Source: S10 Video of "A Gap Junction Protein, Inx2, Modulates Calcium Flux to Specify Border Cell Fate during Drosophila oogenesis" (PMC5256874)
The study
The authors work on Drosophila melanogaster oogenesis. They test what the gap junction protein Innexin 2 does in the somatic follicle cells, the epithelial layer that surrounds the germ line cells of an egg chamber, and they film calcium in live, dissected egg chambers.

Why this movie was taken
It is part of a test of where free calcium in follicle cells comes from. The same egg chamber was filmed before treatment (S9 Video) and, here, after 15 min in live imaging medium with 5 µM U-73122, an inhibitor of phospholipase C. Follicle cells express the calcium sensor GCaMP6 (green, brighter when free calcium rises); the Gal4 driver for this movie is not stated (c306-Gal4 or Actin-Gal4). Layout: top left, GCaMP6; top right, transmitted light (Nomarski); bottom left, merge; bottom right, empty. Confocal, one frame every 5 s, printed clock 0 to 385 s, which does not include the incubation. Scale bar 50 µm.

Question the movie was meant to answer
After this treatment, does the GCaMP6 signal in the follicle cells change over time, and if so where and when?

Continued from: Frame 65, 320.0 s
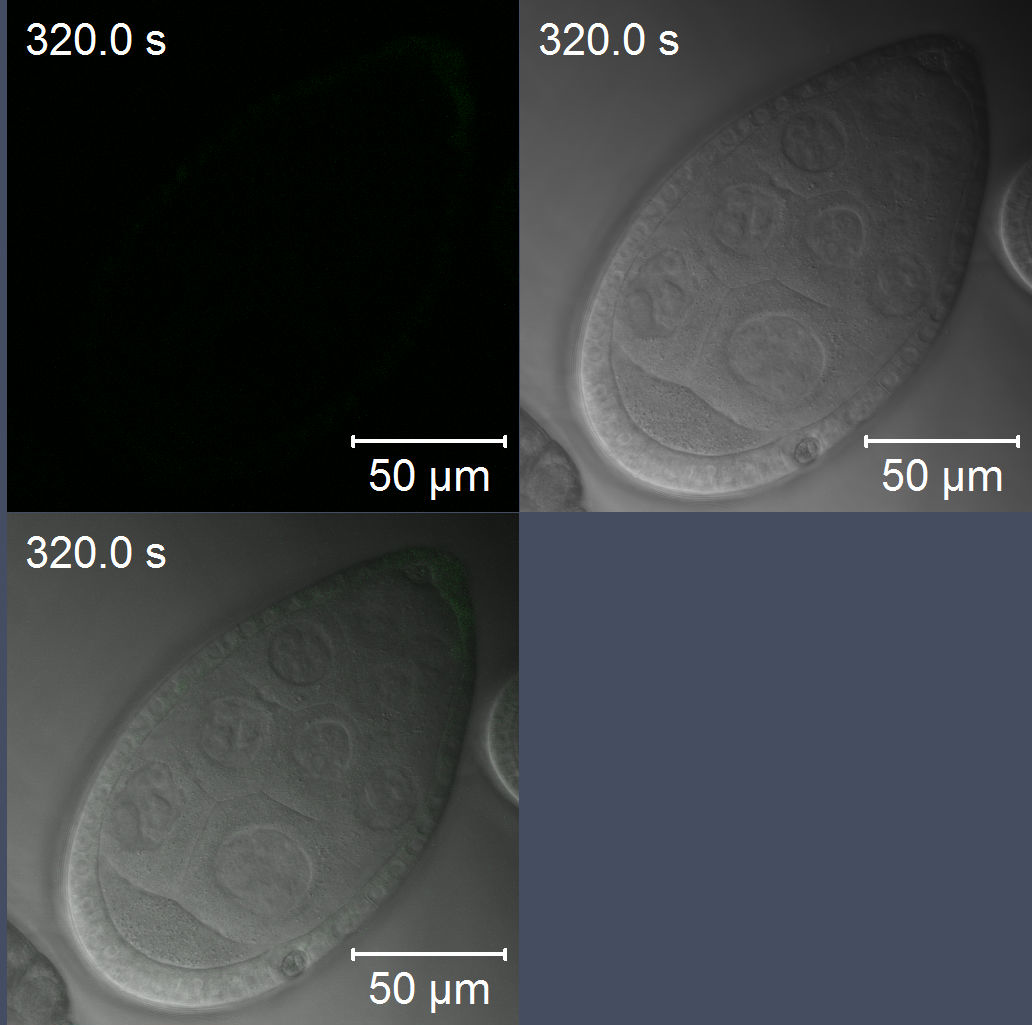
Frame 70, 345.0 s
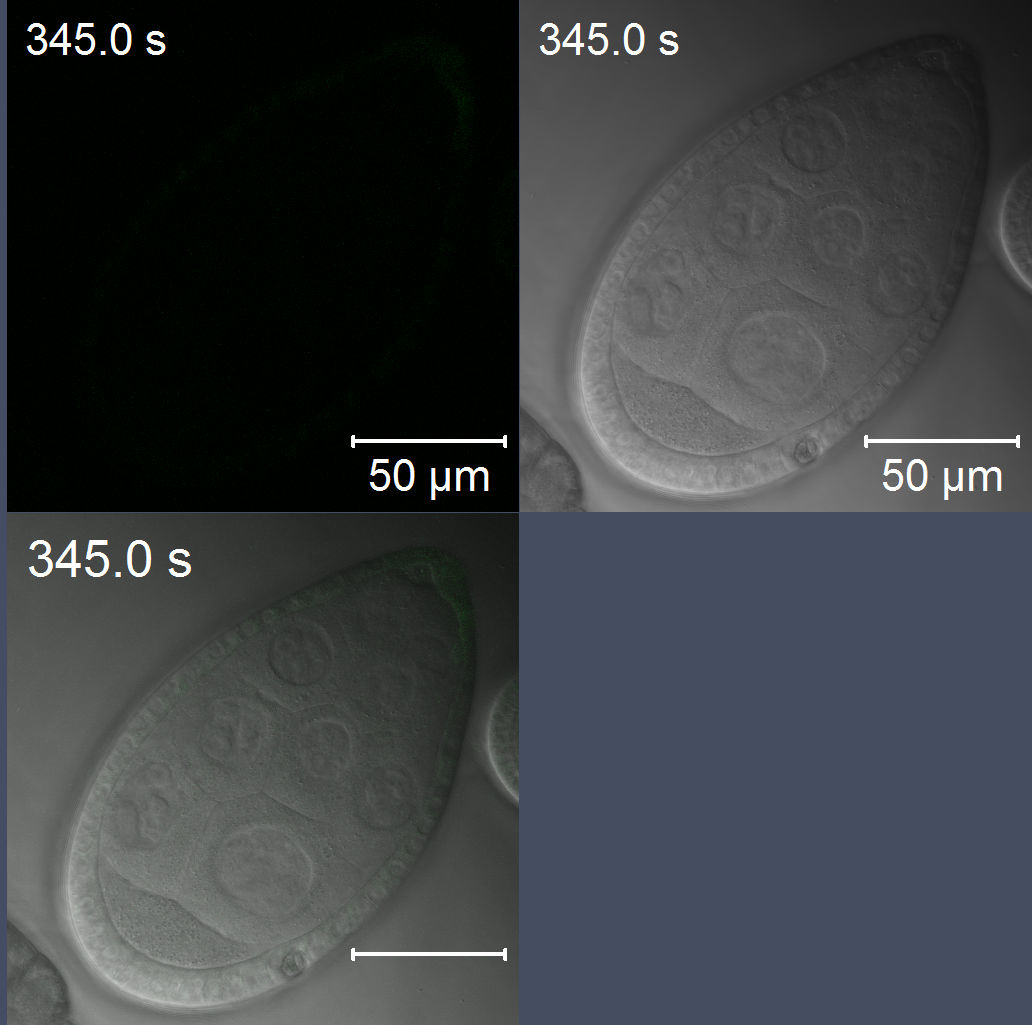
The follicle cells show no calcium flash from 320 to 345 s. GCaMP6 remains faint at the anterior tip and fainter along the nurse cells, the brightened patch on the anterior flank holds its level, and nothing passes from cell to cell.

With the 15-minute incubation added, the chamber has now spent roughly 21 minutes since U-73122 was applied, and the follicle cells show no sign of calcium signalling returning. Sustained quiet is plausible because U-73122 carries a reactive maleimide group that could bind proteins covalently, and in Drosophila spermatocytes its effects did not reverse on washing (PMC1888687). That reactivity also allows off-target effects, so the silence fits too little IP3 without proving it. A chamber given U-73343, the analogue lacking the reactive double bond, would be a useful, though imperfect, comparison.

The nurse cell nuclei shift only slightly in appearance, while the follicular layer holds its section and the oocyte keeps its form.

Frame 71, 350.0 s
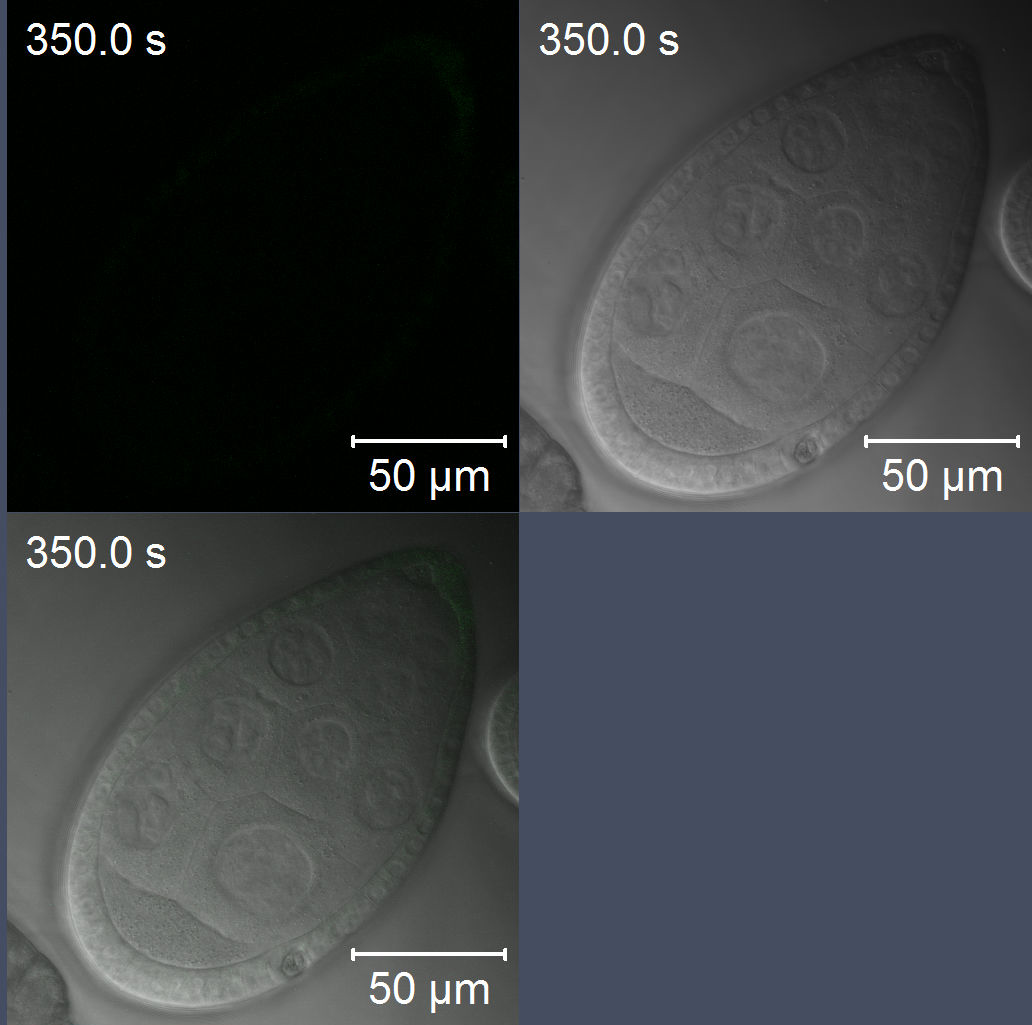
The follicle cells do not visibly change between 345 and 350 s. GCaMP6 stays faint at the anterior tip and fainter in the cells over the nurse cells, with differences no larger than frame-to-frame flicker, and no cell starts a calcium rise.

The continuing quiet bears on where follicle cell calcium could come from. A calcium entry route across the plasma membrane that worked without phospholipase C could still produce transients in U-73122, unless the drug blocks entry itself, as reported in fibroblasts and neutrophils (PMC1888687); no large transients appear in the cells in view. Even so, dependence on phospholipase C would not by itself place the source in the endoplasmic reticulum. In Drosophila photoreceptors, the enzyme also opens TRP channels that admit calcium from outside. Too little IP3 to open the stores remains a plausible reading, but separating these routes would need calcium-free medium or direct disruption of the IP3 receptor. The nurse cell nuclei and oocyte keep their form and place.

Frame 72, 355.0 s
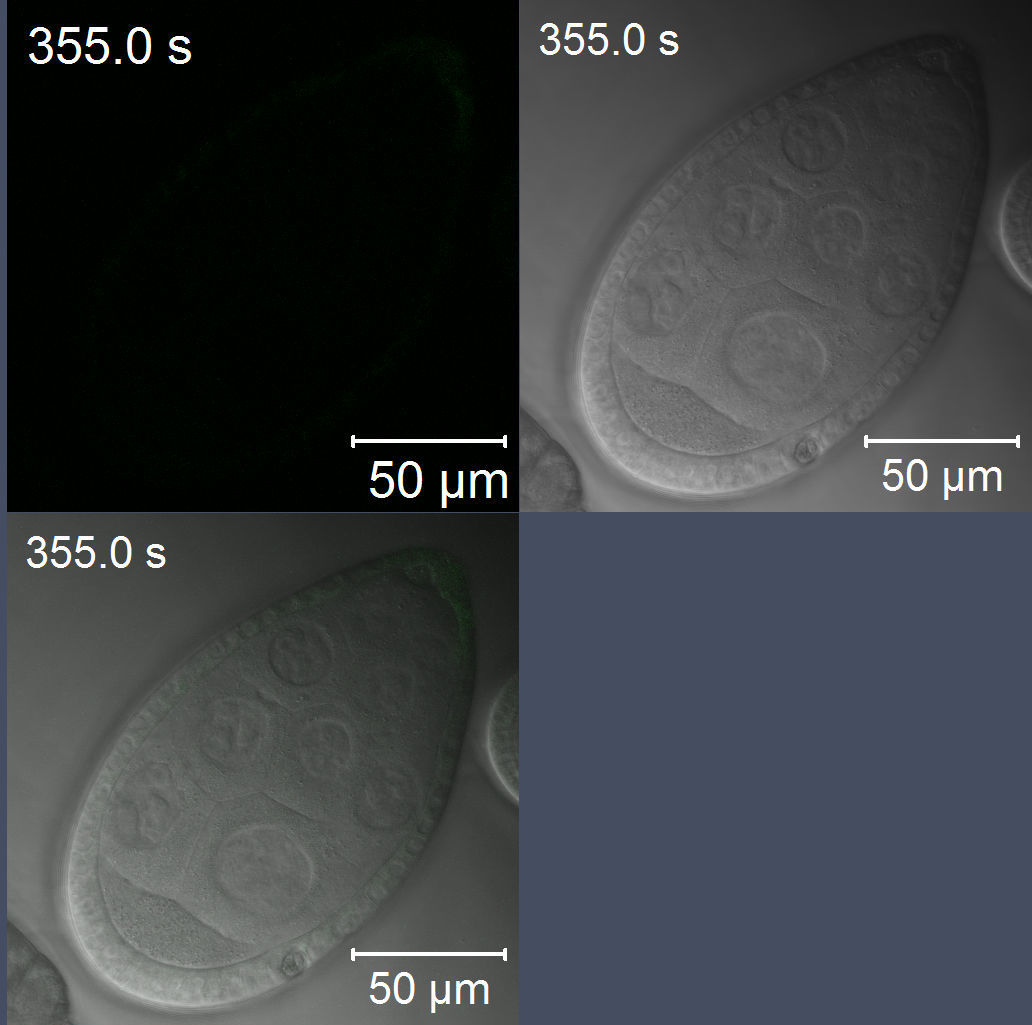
The follicle cells do not visibly change between 350 and 355 s. GCaMP6 stays faint at the anterior tip and barely detectable along the sides, with differences no larger than frame-to-frame flicker, and no cell starts a calcium rise or passes one to a neighbour.

Silence this complete would not require phospholipase C to be fully blocked. In other cells, IP3 receptors respond to IP3 and calcium together, and released calcium helps open neighbouring receptors, so release behaves like a threshold. Partial inhibition could therefore hold IP3 below the level needed for a transient while some enzyme activity continues. Small local releases that fail to spread might still occur below what GCaMP6 can show at this brightness and frame rate. This is a possible mechanism, not something the movie shows. The nurse cell nuclei and oocyte keep their form and place.

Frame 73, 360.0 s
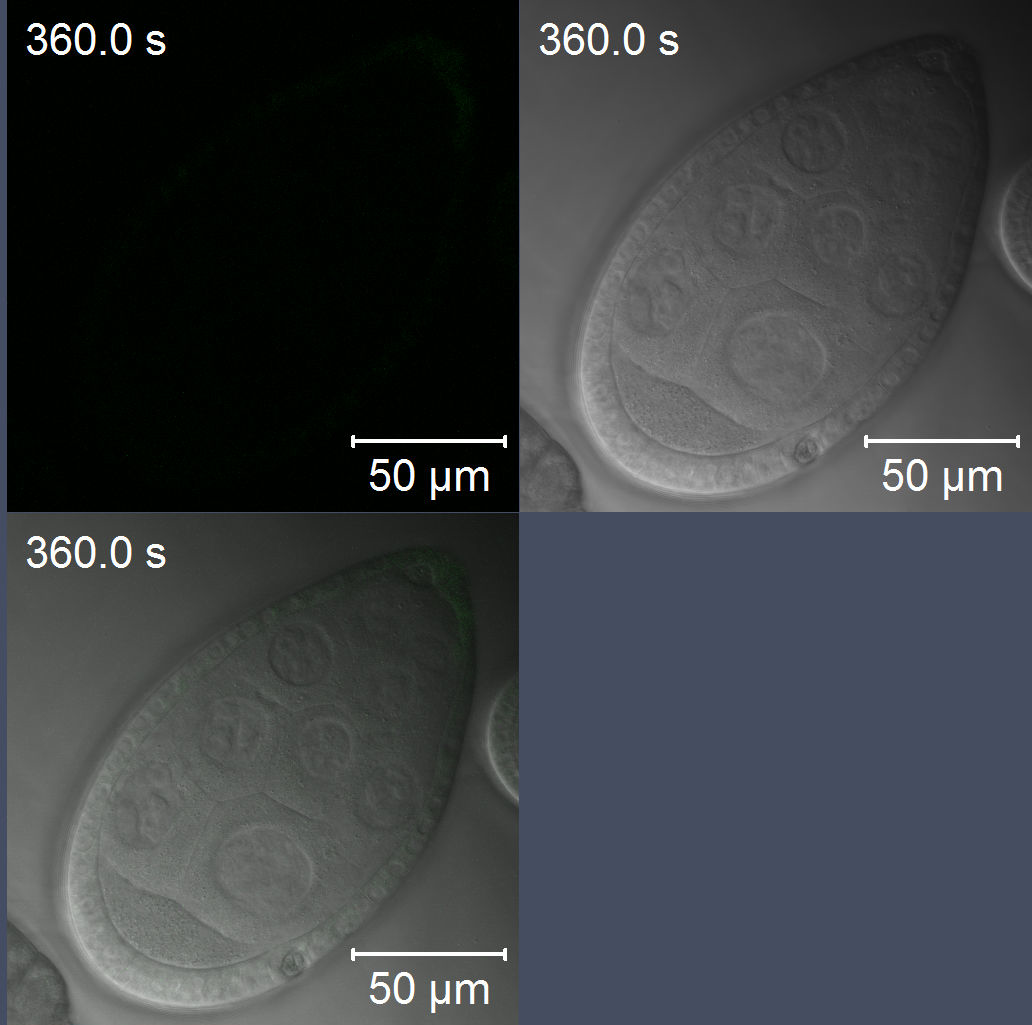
The follicle cells do not visibly change between 355 and 360 s. GCaMP6 stays faint at the anterior tip and barely above background along the sides, with differences no larger than frame-to-frame flicker, and no cell starts a calcium rise.

The absence of spread says nothing about whether the follicle cells are still coupled. A wave needs a cell that fires first, and none is seen to do so, so open Innexin 2 channels would have no visible rise to pass on. The silence therefore fits a missing trigger, probably too little IP3, without requiring closed gap junctions. Lost coupling alone would more simply leave single cells flashing without recruiting neighbours, unless those cells need signals from their neighbours to fire, and no such isolated flashes appear in the cells in view. The nurse cell nuclei and oocyte keep their form and place.

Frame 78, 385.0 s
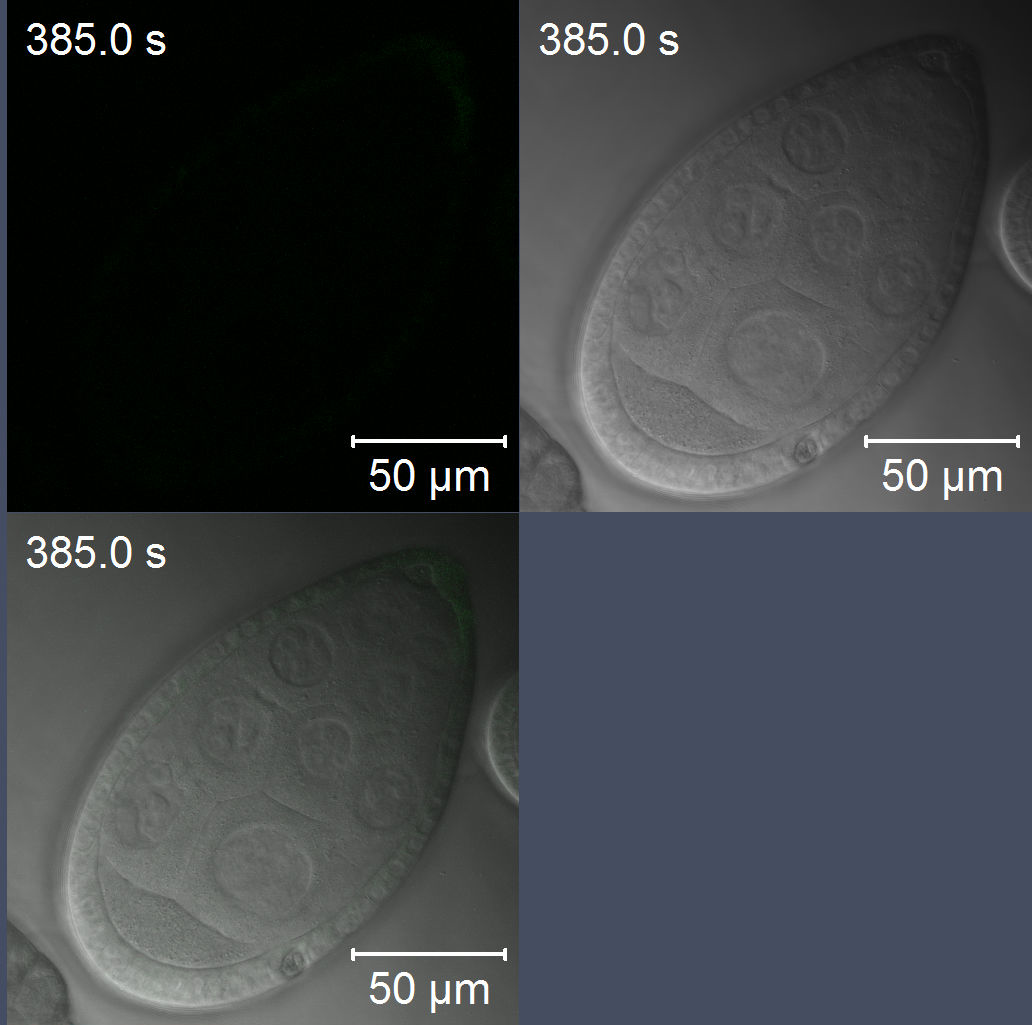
The follicle cells show no flash or wave from 360 s to the end of the recording at 385 s. GCaMP6 remains faint at the anterior tip and barely above background along the sides. The one local exception is the patch on the anterior flank facing the neighbouring chamber, which ends about half again as bright as it began without spreading. Over the whole movie, then, the answer is no for calcium transients: after U-73122, the follicle cells in view show none in 385 s, only a steady, anteriorly biased glow with this small, slow change.

Before treatment (S9 Video) the anterior cells of the same chamber flashed in about three episodes, so the loss is what one would expect if they need phospholipase C to make IP3 and open the endoplasmic reticulum stores. But those flashes ended by about 190 s, leaving the untreated cells quiet for roughly 200 s, and the second recording also comes later after dissection, so activity could already have been running down. A chamber given solvent alone for the same period would test this. The follicular layer, nurse cells and oocyte keep their overall form, so gross deterioration is not evident.

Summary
Follicle cells form an epithelium around the nurse cells and oocyte, here at about stage 8 to early 9. In many epithelia, phospholipase C makes IP3, which releases calcium from the endoplasmic reticulum, and gap junctions can let the signal pass to neighbours. From 0 to 385 s, after 15 minutes in U-73122, the follicle cells showed no calcium transient or wave. GCaMP6 stayed faint at the anterior tip and barely above background along the sides. One small patch on the anterior flank brightened slowly, from about 100 s and again after about 270 s, ending roughly half again as bright without spreading. Before treatment (S9 Video), anterior cells of the same chamber were brightly lit until about 60 s and flashed again at 75 to 80 s and 150 to 180 s, then stayed quiet for about 200 s. In the germline, nurse cell nuclei changed their visible contents while the follicular layer hardly altered; one near the oocyte was lobed throughout and its lobes became smoother after about 200 s. The chamber kept its form, so the quiet came without visible collapse. It fits too little IP3, but emptied stores, off-target effects or activity running down would look similar.

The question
No for transients: after U-73122, no follicle cell in view flashes at any time or place. The only measurable change is the slow, small brightening of one patch on the anterior flank. The movie answers this clearly for large transients in the anterior cells, where the untreated chamber flashed, and only partly for the dim cells around the oocyte, cells outside the optical section, and small or very brief events. It does not show that the drug caused the silence. About three episodes in 385 s before treatment make a blank recording unlikely by chance (about 5% if episodes are independent), but they all came in the first half, so activity may already have been declining. Repeats, a solvent control for time in culture and a test for off-target effects are needed. The movie also cannot locate the calcium source by itself.

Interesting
1. The anterior follicle cells stay brighter than the rest, as they were between flashes before treatment. They may hold higher resting calcium or simply more sensor; the caption of S9 Video gives the driver as c306-Gal4, which favours terminal follicle cells. Co-expressing a calcium-insensitive fluorescent protein under the same driver would separate the two, and would also show whether the brightening patch on the flank is calcium or a cell moving into the section.

2. A refractile round body, about 8 µm across, sits in the follicular layer near the posterior and slides steadily by about 1 µm toward the posterior by 385 s, while the chamber outline beside it stays almost still. A similar refractile cell is already there before treatment. It could be a dying cell being carried or cleared, but I am unsure of its identity. A death marker, a membrane label and z-stacks would test this.

3. The nurse cell nuclei slowly change appearance while the follicular layer stays in the same section, and they do so before treatment too, so the drug need not be the cause. In other work, dynein-driven microtubules move bulk cytoplasm through nurse cells at these stages (PMC8896832), which might turn or deform the nuclei (moderate to low confidence). Fast z-stacks with a nuclear envelope marker, with and without dynein or microtubule inhibition, would tell.

